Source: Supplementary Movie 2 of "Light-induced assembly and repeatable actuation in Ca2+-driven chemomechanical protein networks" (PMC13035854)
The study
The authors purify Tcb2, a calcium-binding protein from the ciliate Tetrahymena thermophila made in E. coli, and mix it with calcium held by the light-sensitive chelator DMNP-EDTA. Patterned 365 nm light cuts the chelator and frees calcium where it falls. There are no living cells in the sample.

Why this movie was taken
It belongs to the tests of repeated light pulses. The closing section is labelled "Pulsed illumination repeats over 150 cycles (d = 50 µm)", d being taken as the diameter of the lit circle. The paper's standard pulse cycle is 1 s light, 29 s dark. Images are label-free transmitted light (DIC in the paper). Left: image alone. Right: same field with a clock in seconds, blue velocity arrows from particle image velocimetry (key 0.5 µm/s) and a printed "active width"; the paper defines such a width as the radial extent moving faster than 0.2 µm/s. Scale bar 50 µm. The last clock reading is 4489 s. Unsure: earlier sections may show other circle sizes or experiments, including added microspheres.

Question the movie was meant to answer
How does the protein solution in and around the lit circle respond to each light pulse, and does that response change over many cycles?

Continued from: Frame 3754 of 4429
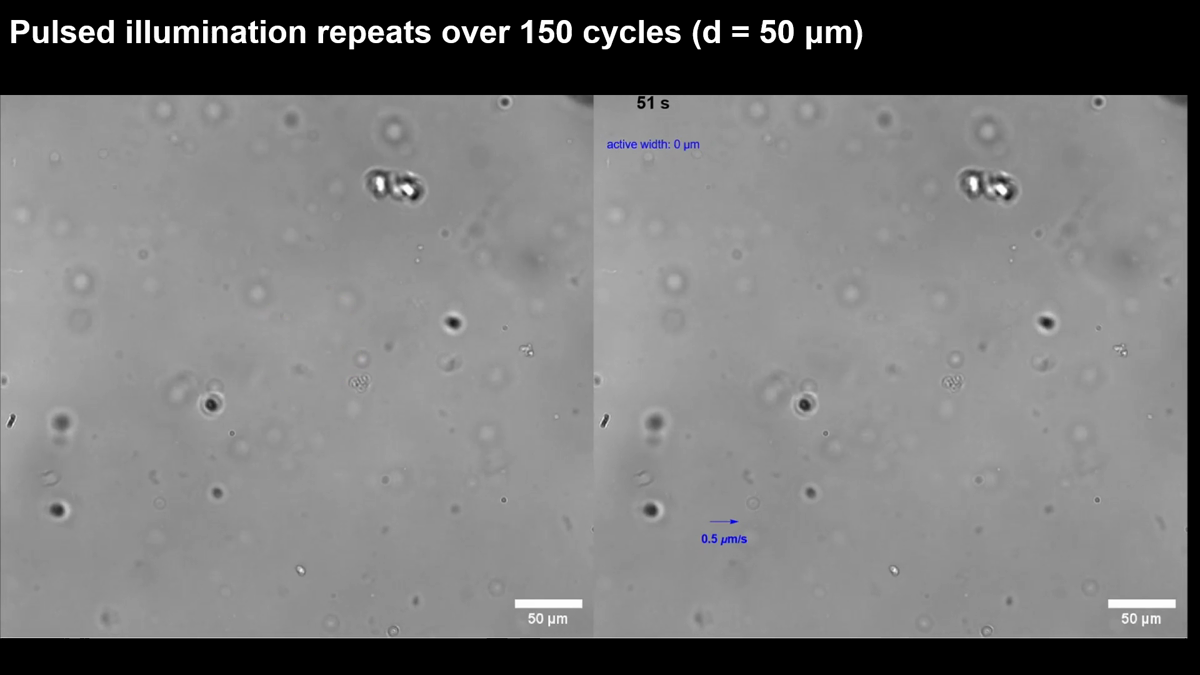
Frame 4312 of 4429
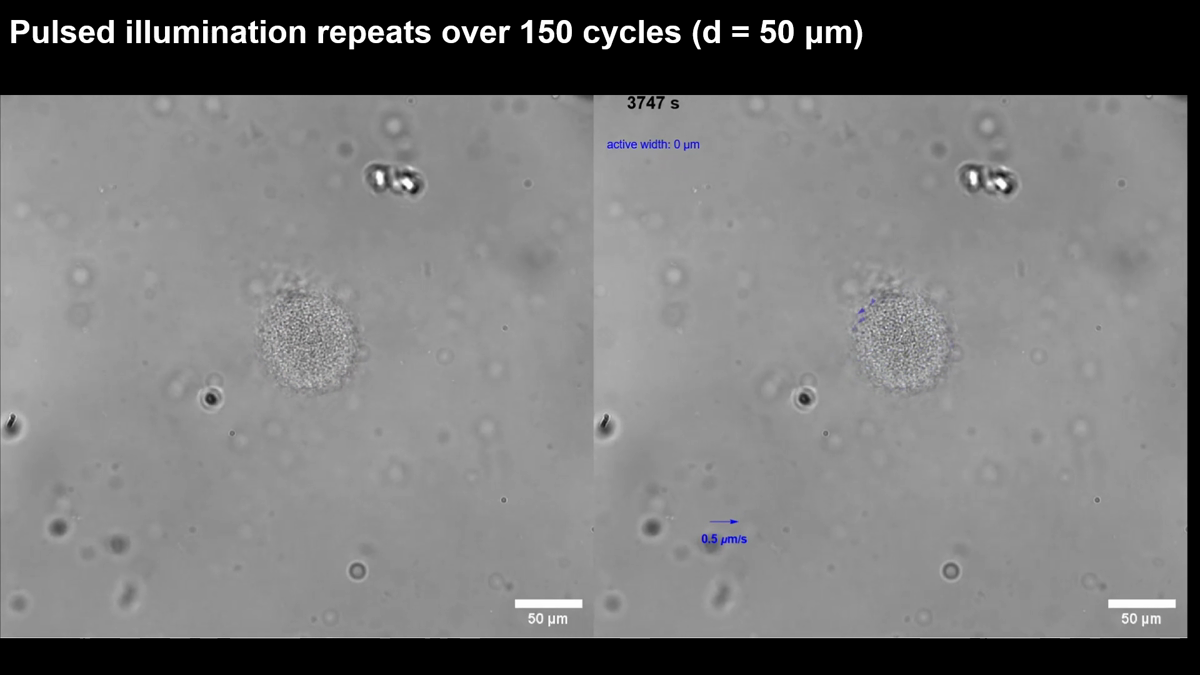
Each small pulse can raise a full Tcb2 disc from the start; what builds slowly is the network left behind in the dark. At 319 s a granular disc about 66 µm across fills the field of the pulse, drifting mostly sideways with a printed active width of 25.8 µm, and by 369 s nothing remains. Residue is only sparse grains at 685 s, a loose patch about 55 µm across by 1269 s and a dense disc about 73 µm across by 2531 s. It is about 75 µm wide at 3747 s, roughly 125 cycles on. Early recapture of calcium is therefore nearly complete, and later pulses leave protein that survives. Unlike the 75 µm series, widening then stops: chelator diffusing in probably replenishes calcium capture around the smaller source, although Tcb2 supply or contraction could also limit growth.

The lasting network still moves with the pulses. Arrows fill much of it at 1951, 2163 and 2585 s, largely turned inward, and part of it at 1319, 1743, 2377, 2797 and 3431 s. These bursts recur at multiples of about 30.2 s, with near-stillness between. The printed width is zero in bursts such as 1951 s yet non-zero when nothing is drawn, so it is unreliable here.

By 3747 s the edge is sharper, perhaps because repeated contraction compacts loose rim network. Loose distant clumps do not converge on the disc, so long-range pull is not supported here.

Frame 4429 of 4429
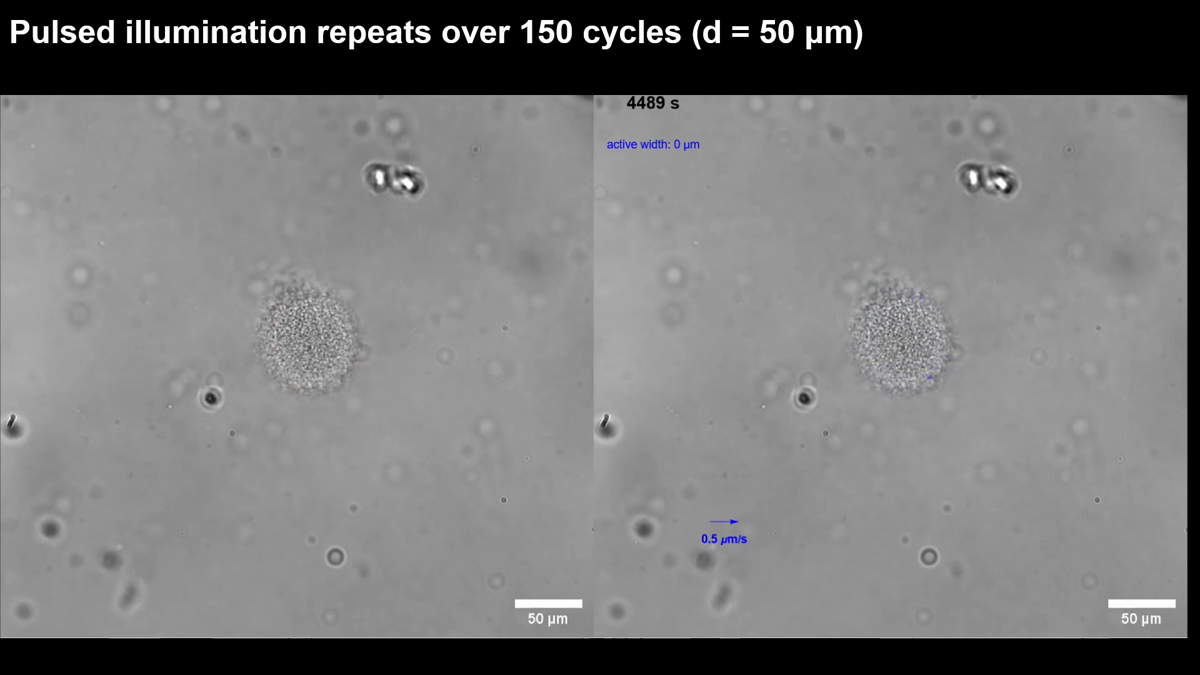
The Tcb2 network holds its size, about 75 µm across, through roughly 25 more cycles if the period is 30 s, and it can still be set in motion. At 4063 s arrows cover the rim and one side, mostly pointing outward, as when the whole 75 µm network moved outward at 1043 s. It could be an early moment of a pulse or recoil after one. This is the only burst I caught here. Other frames probably only a few seconds after a pulse, such as 4277 and 4489 s, show almost no arrows, where similar moments near 2000–2600 s showed many. The response may therefore have become shorter or weaker, but so few instants cannot decide whether it fatigues.

The constant width suggests that each pulse's gain is balanced by release or contraction before the next, while chelator and fresh Tcb2 diffuse in. The network neither dissolves nor forms the coarse rim of the larger circle.

The light drawn at 4277 s measures just over 80 µm and about matches the network, apart from a loose fringe. Both pulsed overlays exceed their stated diameters about 1.6-fold, so a scaling mismatch is likely. Relative to its overlay, this network barely spreads beyond the light, whereas the larger one reached about twice its width.

A loose clump near the network drifts away while others stay fixed, so background flow explains the drift better than network pull.

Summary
Tcb2 acts as a calcium-switched network former. Light cuts DMNP-EDTA, the freed calcium diffuses outward, and Tcb2 assembles and contracts until intact chelator probably recaptures the calcium.

Under continuous light (75 µm circle), the whole young network contracted inward at 7 s; by 21 s inward motion was confined to a ring behind the advancing front, and it soon became patchy. The network reached about 1.85 times the lit width at 95 s, retreated by a sixth in the dark and outlasted the light.

Pulsing the 75 µm circle at first raised a disc that vanished within each cycle. A lasting network followed from about 300 s and widened to 265 µm by 2159 s, with a clumped rim, brief bursts of motion and inward drift of loose clumps from all sides. Pulsing the 50 µm circle raised a full disc at 319 s that was gone by 369 s; a lasting network reached 73 µm by 2531 s and about 75 µm until 4489 s.

In a separate test, beads moved inward outside a lit square and a bead-poor ring formed by 5.8 s, so material is moved as well as recruited. The simulations alternate contraction and recoil as free chelator falls; the sample directly shows none of the chemistry.

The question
Largely answered for the 75 µm circle. The protein responds to pulses with bursts of motion lasting seconds, recurring about every 30.2 s, with near-stillness between. Early pulses assemble network that dissolves again (17–157 s); later ones act on network that persists. From 1195 s the outer network moves inward, at roughly 0.3 µm/s and later 0.4–0.5 µm/s (2133 s), so contraction does not fade over some 70 cycles. Meanwhile the network widens and clumps drift inward faster.

Only partly answered for 150 cycles of the 50 µm circle. Bursts recur at least to 3431 s, and one at 4063 s is mostly outward. Few late instants fall just after a pulse, and some of those show little motion, so weakening is neither shown nor excluded. The printed active width is an unreliable guide, and the drawn light does not track the bursts.

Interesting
1. Early network vanishes within a cycle, whereas later network lasts. Free chelator may be running down, or surviving network may seed regrowth. The change is clear in both pulsed samples; its cause is a guess. Test: measure free calcium with an indicator, and add fresh chelator or preformed network.

2. The 75 µm network's rim moves inward while its core moves outward (1829 and 1981 s), meeting near the inner edge of the clumped rim. The simulation shows the same opposition, which suggests older network recoiling as the rim shortens. I am confident of the pattern, less of the cause. Test: image labelled Tcb2 and beads at high speed through single cycles, varying the pulse interval.

3. The larger circle's network keeps spreading and the smaller one's stops. Resupply of chelator by diffusion may balance a small source but not a large one. I am moderately sure of the contrast, though overlays suggest scaling errors and these are different samples. Test: vary circle size at equal total light dose, and chelator at fixed circle size.

